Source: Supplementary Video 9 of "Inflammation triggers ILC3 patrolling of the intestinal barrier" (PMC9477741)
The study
The authors use intravital two-photon microscopy in anaesthetised mice, with a loop of terminal ileum opened and imaged, to follow group 3 innate lymphoid cells (ILC3s) and test what influences their behaviour, including chemokines blocked with antibodies.

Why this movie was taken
It is the control for a chemokine-blocking experiment. A Rag2−/− RorcGFP Il22TdT mouse (no T or B cells) is filmed before and after intravenous injection of non-blocking isotype antibodies (mouse IgG1 50 µg, rat IgG2a 100 µg, rat IgG2b), mixed with Hoechst to check the injection. Green: RorcGFP, marking ILC3s. Red: Il22TdT, reporting Il22 expression. Blue: Hoechst, nuclei. Single panel of ileum villi, with text cards such as "Before injection". Frames are 2D projections of z-stacks (typically 40–60 µm thick, 7 µm steps, one per 60 s). The printed clock reads 146:46 at the end, probably min:s. Scale bar 50 µm.

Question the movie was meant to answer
How do the green cells in the villi move before and after the injection, and does anything change, and when?

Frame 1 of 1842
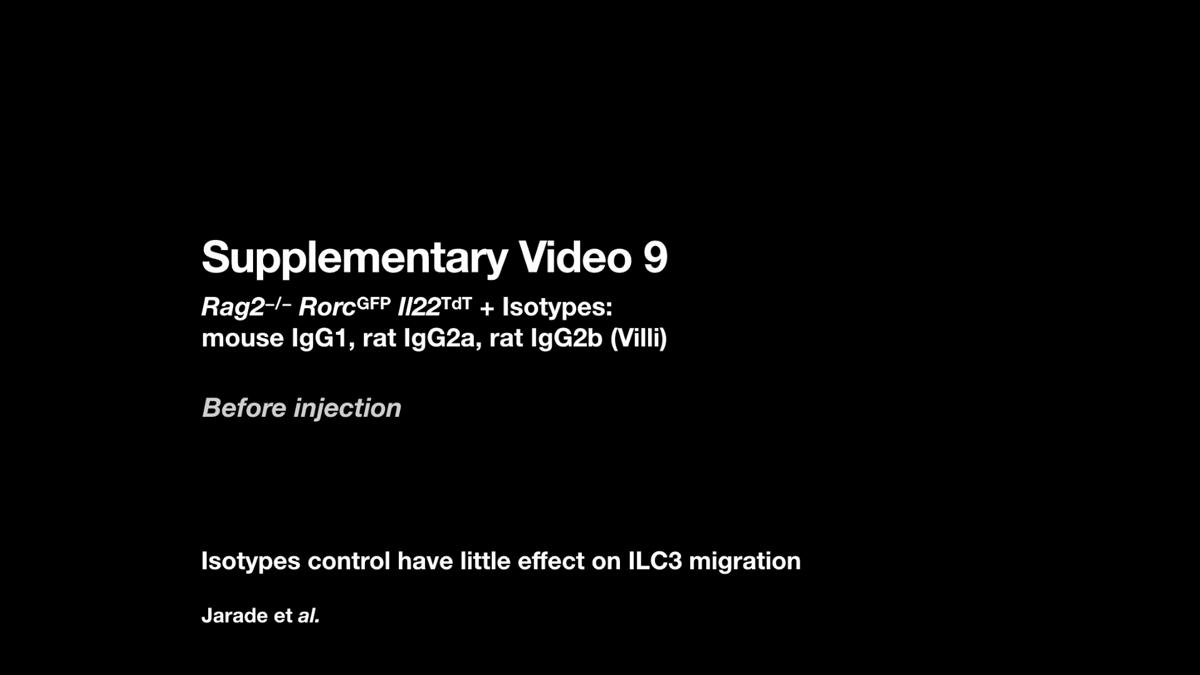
The system is the lamina propria of mouse ileal villi, where group 3 innate lymphoid cells (ILC3s) live beneath a single-layered epithelium, among stromal cells, capillaries and myeloid cells. ILC3s depend on the transcription factor RORγt, so RorcGFP marks them. Without Rag2 there are no T or B cells, which removes the RORγt-positive T cells that would otherwise also carry GFP. From other work, ILC3s respond to myeloid cytokines such as IL-23 and IL-1β by making IL-22, which drives epithelial antimicrobial defence and repair; Il22TdT reports that expression. How far an ILC3 crawls probably determines how much epithelium it can serve, and chemokines sensed through G-protein-coupled receptors are plausible drivers of that crawling.

This experiment tests the control condition: isotype antibodies that block no chemokine, given intravenously. Any change afterwards would reflect the injection, the antibody load, Hoechst, anaesthesia or time under the microscope, rather than lost chemokine signalling. Hoechst reaching nuclei would show that the injected mixture arrived in the tissue.

No tissue is visible yet. The card only places us before injection, so the ILC3s' baseline motility and Il22 expression remain unknown. Its statement of "little effect" is the authors' conclusion, to be checked against the cells.

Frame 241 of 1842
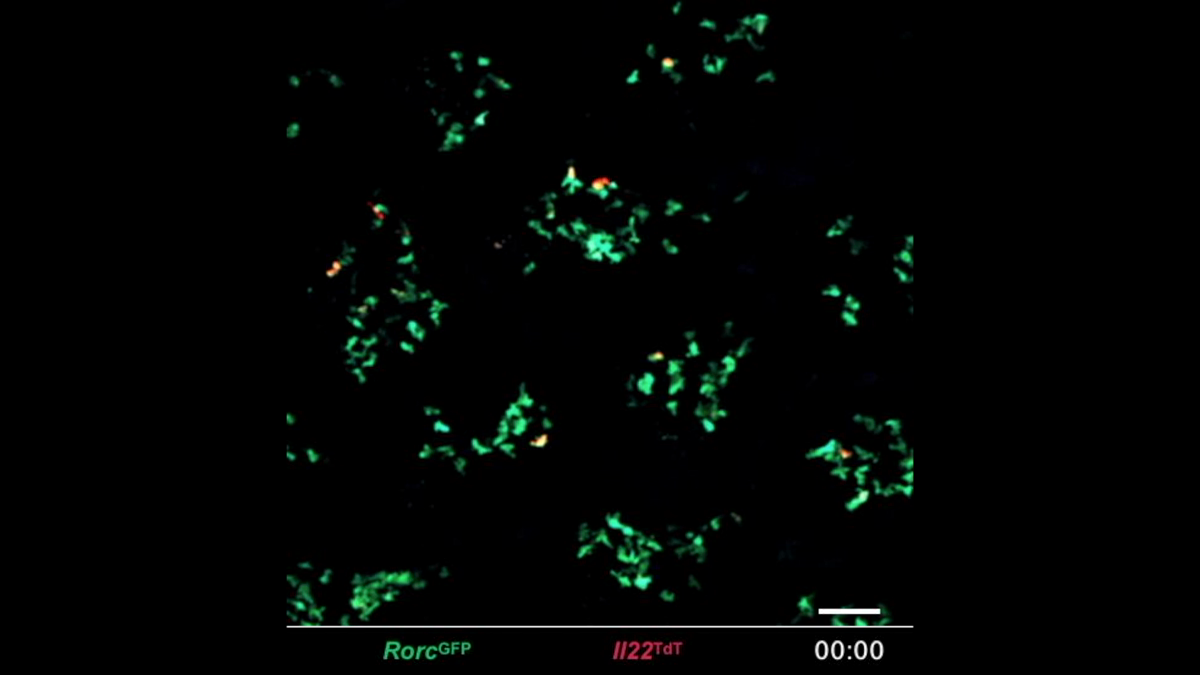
The villi enter the experiment with ILC3s packed into their lamina propria cores and only a small minority reporting Il22. At clock 00:00, the RorcGFP cells form separate groups roughly 70–130 µm across, each probably one villus core; the dark gaps between them would be unlabelled epithelium and lumen. Some ILC3s touch or overlap, though projecting the stack can make cells at different depths look clustered.

About one cell per villus, sometimes two or three, carries strong Il22TdT, usually with GFP, and several of these lie at the edge of their group. That position would put IL-22 close to its epithelial targets, but one time point cannot show whether edge cells are preferentially induced. Sparse reporting suggests local or intermittent cytokine stimulation rather than villus-wide activation.

Many ILC3s are elongated or bent, which fits crawling but equally fits cells squeezed between stroma and capillaries. Motility is still unmeasured. No clear Hoechst-labelled nuclei are visible, as expected before injection.

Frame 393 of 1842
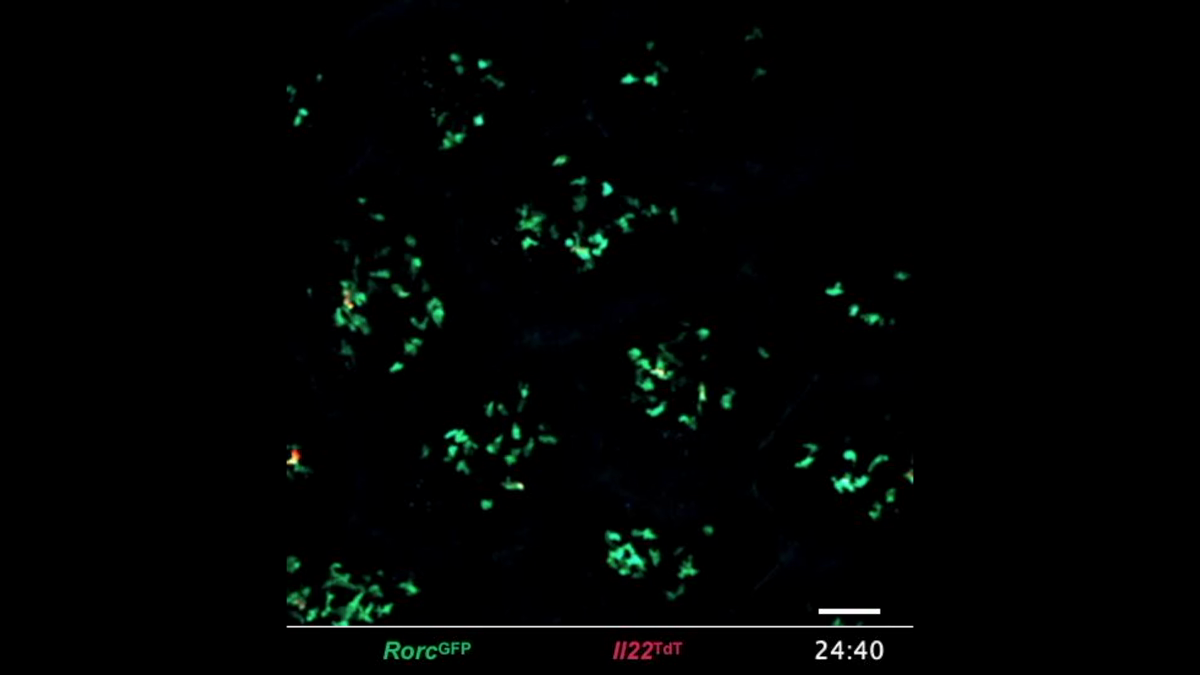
Before any injection, ILC3s in most villi are already crawling, constantly reshuffling within their lamina propria cores. The villi largely hold position while the RorcGFP cells regroup: the central villus opens into a ring by about 12 min, then clusters again. An Il22TdT-bright ILC3 in the villus below travels about 35–40 µm in 16 min (net roughly 2.4 µm/min), then nearly stops. This baseline fits amoeboid patrolling, probably along stroma and basement membrane, with cells bounded by the epithelium.

One upper villus, to the left of the central one, keeps nearly the same cell pattern throughout, arguing against whole-field drift and showing that motility differs between villi, perhaps through local signals or poor perfusion.

The central villus's Il22TdT cell does not stay at one edge: it follows the ring of ILC3s round the core and reaches the opposite margin by about 18–20 min, a path of roughly 70 µm (about 3.6 µm/min). Edge residence can therefore be transient. It dims on the way, probably through movement in depth or bleaching, since tdTomato is too long-lived for this to be Il22 shutdown. Cells lost from the upper-right villus may likewise have left the imaged volume.

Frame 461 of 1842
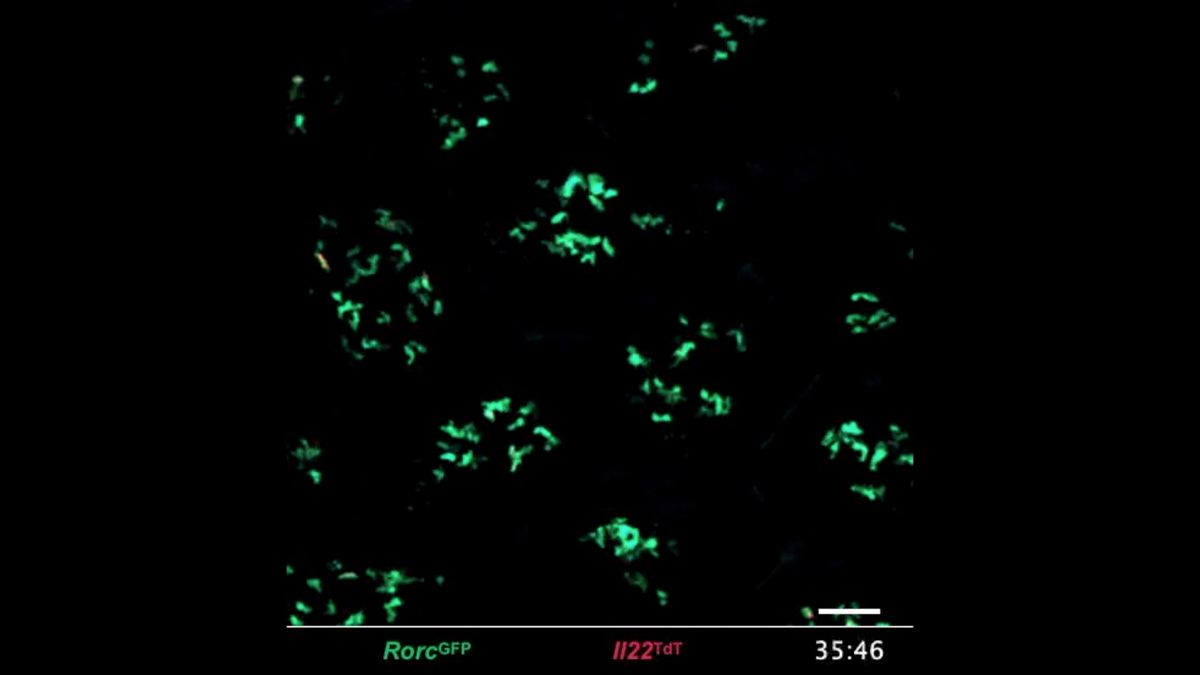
The ILC3s keep patrolling their own villus cores, and with no Hoechst-labelled nuclei yet this still reads as baseline. The clearest track is the Il22TdT-positive ILC3 in the large left-hand villus, which moves about 35–40 µm along and outward to the core's margin in 11 min (roughly 3.4 µm/min), ending stretched along that margin. Expressing Il22 therefore does not require this cell to stop, and the route fits crawling beneath the epithelium.

Around it, ILC3s open into a ring near 32 min and then refill the centre, while the central villus gathers its cells into two dense bands. The upper-left villus remains almost fixed, so its low motility has lasted the whole baseline and is local.

Several Il22TdT-bright cells fade or vanish within minutes, at the left margin by 28 min and in the villus right of centre by 32 min, while a faint one appears near the top. The loss is field-wide: about seven bright reporters at the start of the baseline have become two or three. Movement in depth explains single disappearances, but a one-way fall across villi probably also includes bleaching or a small change of imaged depth, so late time points undercount Il22 reporters.

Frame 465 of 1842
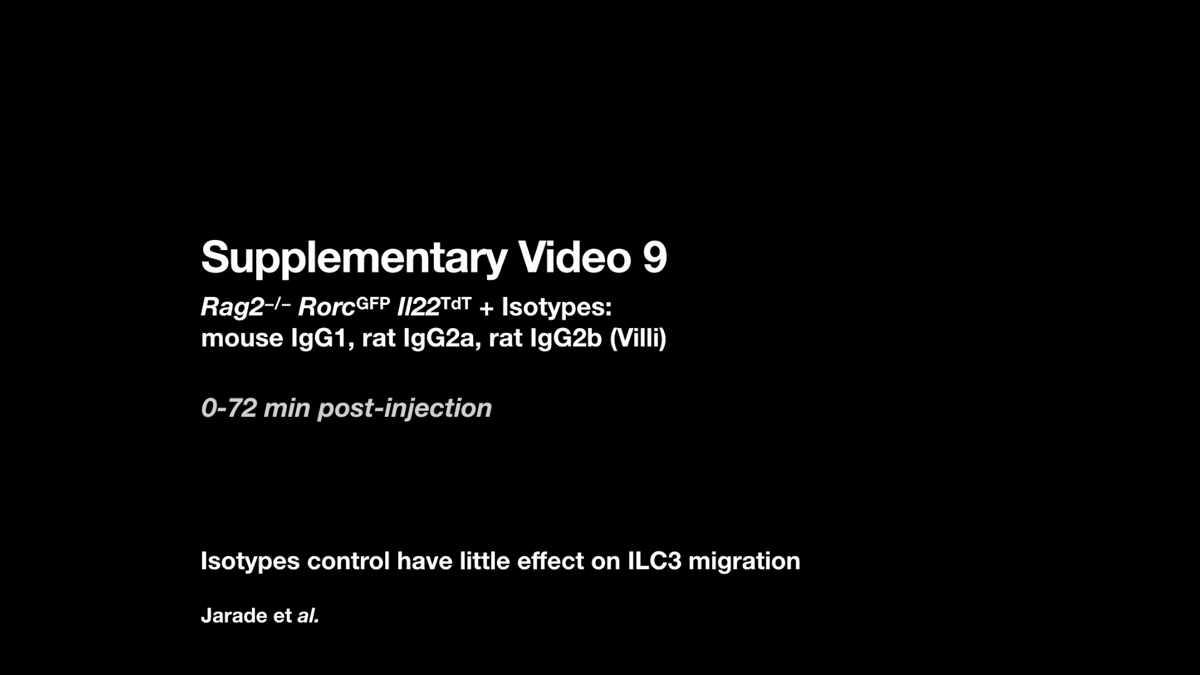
The baseline ends here, with ILC3s still dispersed and clustering within their villus cores at clock 35:46. The card opens the 0–72 min post-injection period but shows no tissue, so neither a response nor its absence can be judged yet.

If the chemokine gradients and receptors are left intact, ILC3s should keep crawling at roughly the earlier pace, the two tracked cells giving about 2–3.5 µm/min. The IgG is probably not wholly inert: Rag2−/− mice make no antibody of their own, so Fc receptors on lamina propria macrophages would be largely unoccupied, and binding could alter local cytokines. This makes isotypes a better control than saline.

One refinement to my first note: Hoechst-labelled nuclei would confirm delivery through the blood, but this small dye crosses capillary walls faster than IgG, so they would not time antibody arrival. A slow drift in motility could equally reflect anaesthesia or perfusion.

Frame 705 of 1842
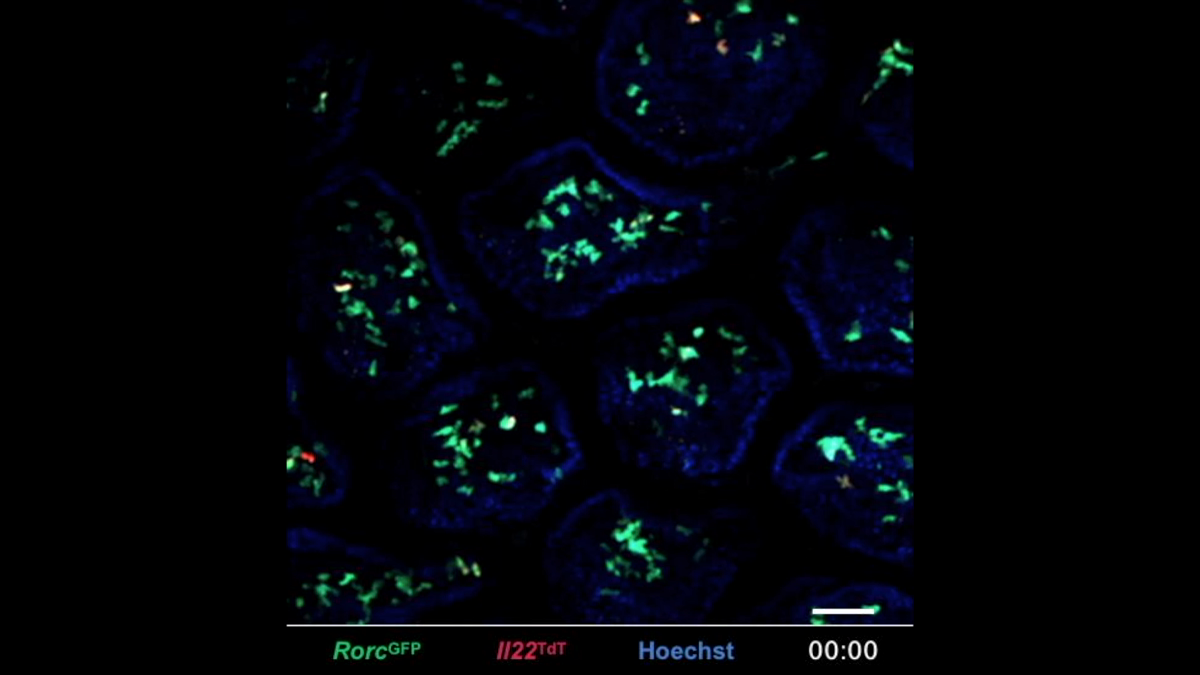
The injected mixture appears to have reached the villi by the first post-injection frame, while ILC3s remain spread through the cores with sparse Il22 reporting. Signal in the Hoechst channel, not evident at baseline, now outlines whole villi as a fine rim with speckled patches inside. Sharp nuclei are hard to resolve, so epithelial autofluorescence may contribute. Because staining is already present at 00:00, filming probably began minutes after injection, although Hoechst can leave capillaries quickly.

The outlines support the earlier anatomical guess: each RorcGFP group sits inside one villus, mostly set back from its outer border, leaving room for the epithelium. Il22TdT still marks only about one to three cells in most villi, giving no sign of abrupt, widespread induction. One bright cell in the left-margin villus shows little GFP, perhaps an ILC3 with low RorcGFP or another Il22-expressing cell.

The clock has restarted, so cells cannot be tracked across the break, and one time point cannot reveal motility.

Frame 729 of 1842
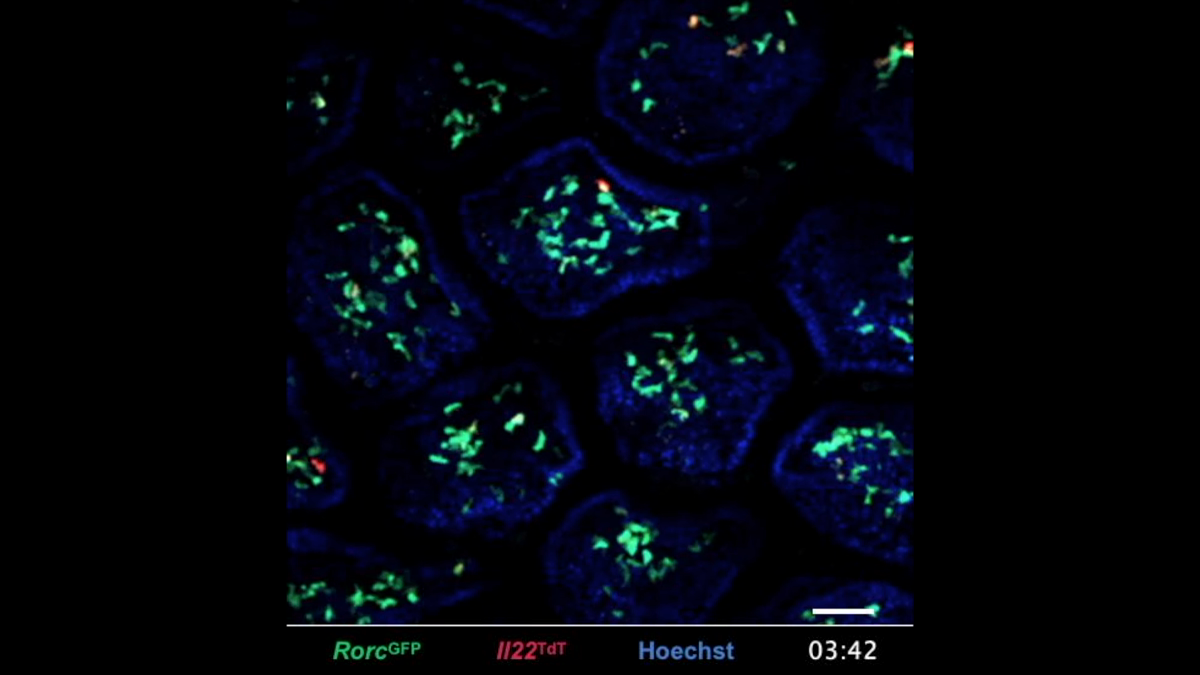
ILC3s are moving within minutes of the injection, so the isotype mixture has not caused an immediate arrest. Over 3 min 42 s the villus outlines in the Hoechst channel hold position while the RorcGFP cells rearrange inside them. In the central villus the cells spread from compact groups into a looser ring, and in the villus below and to its right a fused-looking mass separates into distinct bent cells. The Il22TdT-bright cell in the small left-margin villus shifts about 10 µm (roughly 3 µm/min), within the baseline range.

The upper-left villus does change. Its ILC3s barely moved for 36 min at baseline, yet now stretch, bend and shift within 4 min. Restored perfusion, the injected fluid or antibody, or disturbance during the break could have released them; a small change of depth could also bring different cells into view, though one or two old neighbours look recognisable.

An Il22TdT-bright cell appears at the central villus's upper margin by 01:14 and then stays there, while the bright cell in the large left villus dims. Minutes are too short for new tdTomato to be made and mature, so movement through depth again fits better than Il22 induction or shutdown. A slower effect remains possible.

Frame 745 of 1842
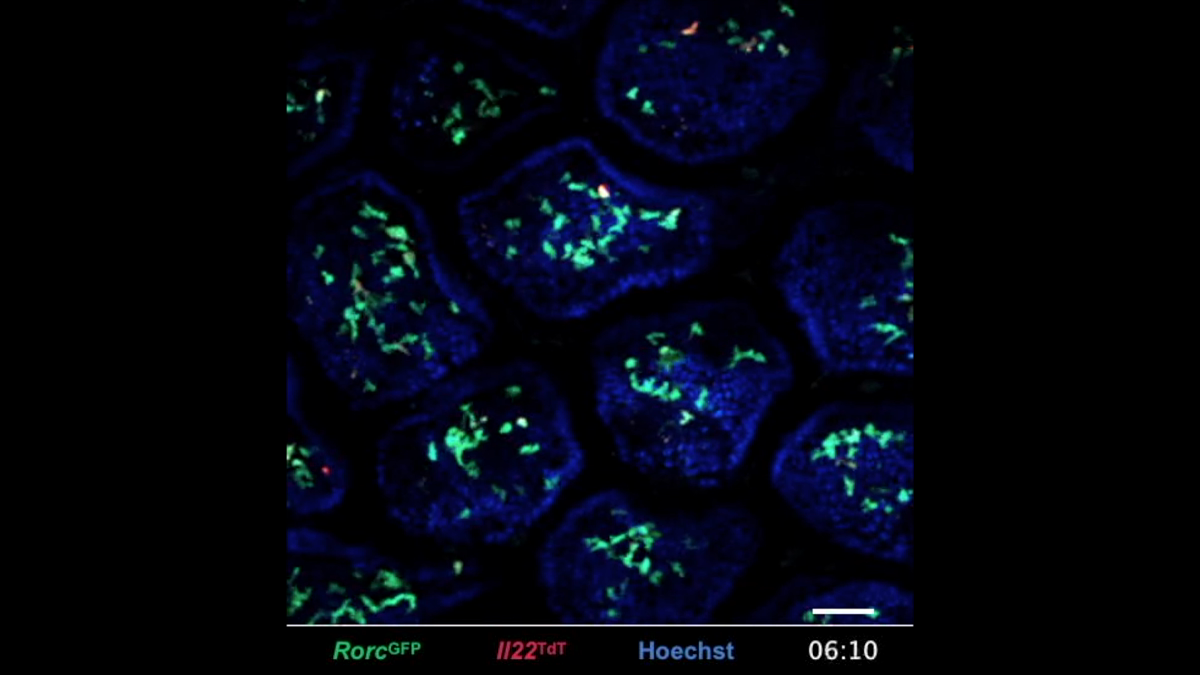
ILC3s keep crawling at a baseline-like pace six minutes into the post-injection recording, so there is no sign of early slowing, and the previously fixed upper-left villus stays active. In the lower-left villus, one cell turns and moves about 10 µm in 2 min 28 s (roughly 4 µm/min, slightly above the earlier tracks). Beside it, what looked like one elongated cell resolves into an Il22TdT-positive ILC3 and a rounder GFP-only neighbour that draw apart, suggesting a brief contact. The central villus's Il22TdT cell barely moves while its neighbours regroup, so motility differs between cells within one villus.

Hoechst-labelled nuclei now resolve as closely packed dots, strengthening in the villus below and right of centre, then inside the central villus. Dye is probably still accumulating, although small depth shifts could bring more nuclei into view. Depth shift better explains the upper-right villus, where a bright Il22TdT cell and its GFP-positive neighbours fade together after 04:56, and perhaps the left-margin villus, whose Il22TdT cell shrinks to a dot.

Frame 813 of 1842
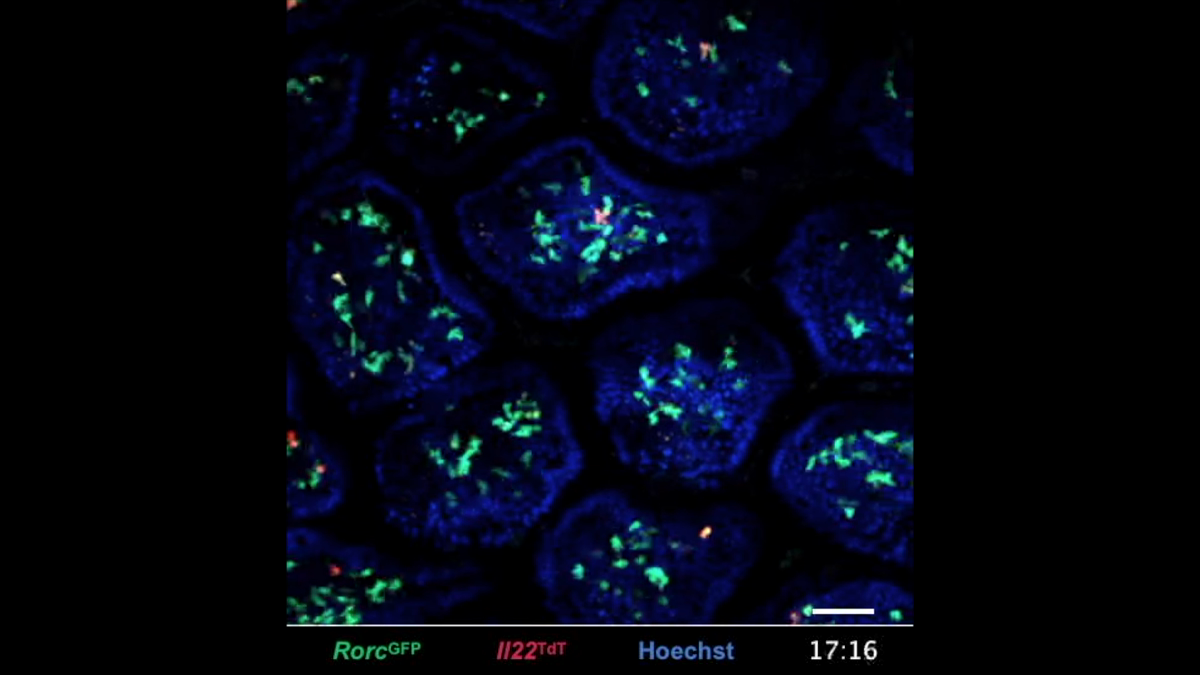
ILC3s are still patrolling freely 17 min into the post-injection recording, at about the baseline pace, so the isotype antibodies have caused no visible slowing. The central villus's Il22TdT cell drifts about 10 µm along the margin until 11:06, then turns inward, ending roughly 20 µm from its start (about 2 µm/min) and newly lobed. Its earlier stillness was therefore a pause, not a lasting difference from its neighbours; stop-and-go crawling fits better.

Groups also form and break up: in the lower-left villus, a central cluster spreads into a branching chain by 11:06, then splits into two groups by 17:16. This could reflect local attractants or shared stromal paths, or cells overlapping in projection.

More Il22TdT-bright cells are now visible. One appears by 09:52 in the lowest central villus, apart from the main ILC3 group, then crawls about 15 µm. Its sudden arrival suggests entry from another depth; others emerge near the field edges, so widespread Il22 induction is not established.

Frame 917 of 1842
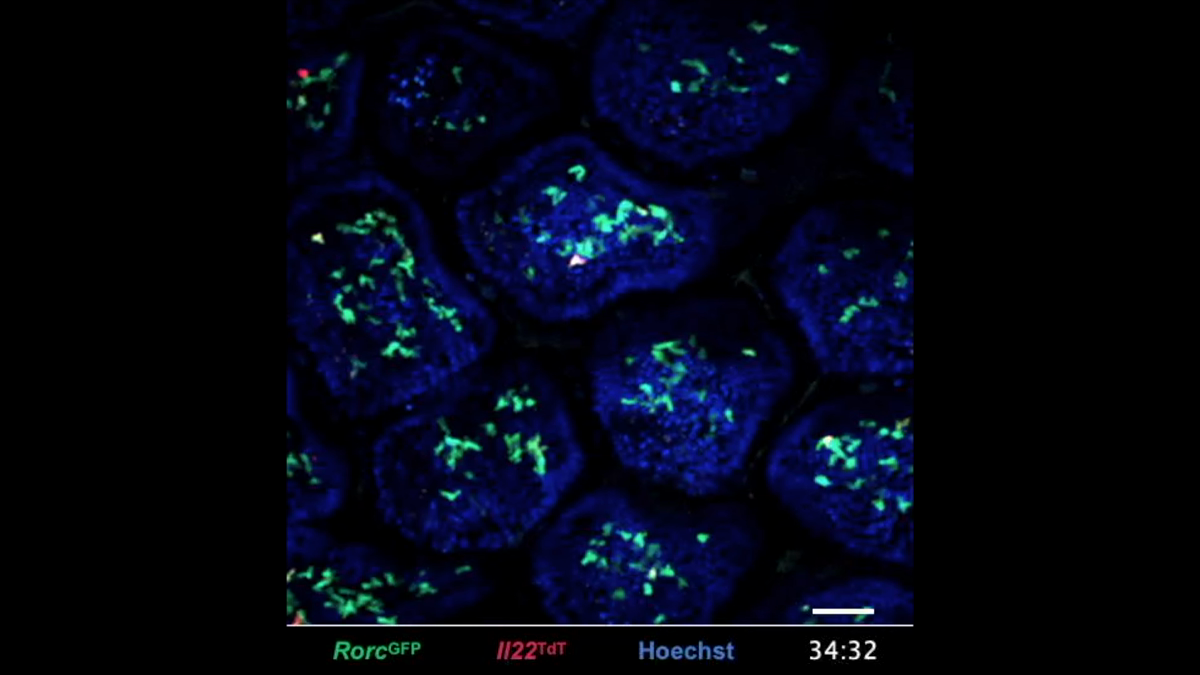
ILC3s keep patrolling at the baseline pace through 34:32, so the isotype antibodies still cause no delayed slowing. The central villus's Il22TdT cell shows this best: it crosses the core from its inner position to the opposite margin, about 40 µm in 17 min (roughly 2.4 µm/min), changing from lobed to elongated to compact. Another in the large left villus goes about 35 µm with a pause near 23–26 min, and one in the upper-right villus covers about 45 µm in 11 min (4 µm/min) before passing out of view. Il22-expressing cells therefore retain sustained migration, probably as stop-and-go crawling.

The surrounding ILC3s repeatedly form bands and clusters while villus borders hold, arguing against whole-tissue drift.

Il22TdT signal shows turnover rather than a rise: the lowest central villus loses its bright cell by 19:44, while another appears in the upper left-margin villus by 32:04. More core nuclei resolve with Hoechst, reflecting continued dye entry or slight changes in imaged depth.

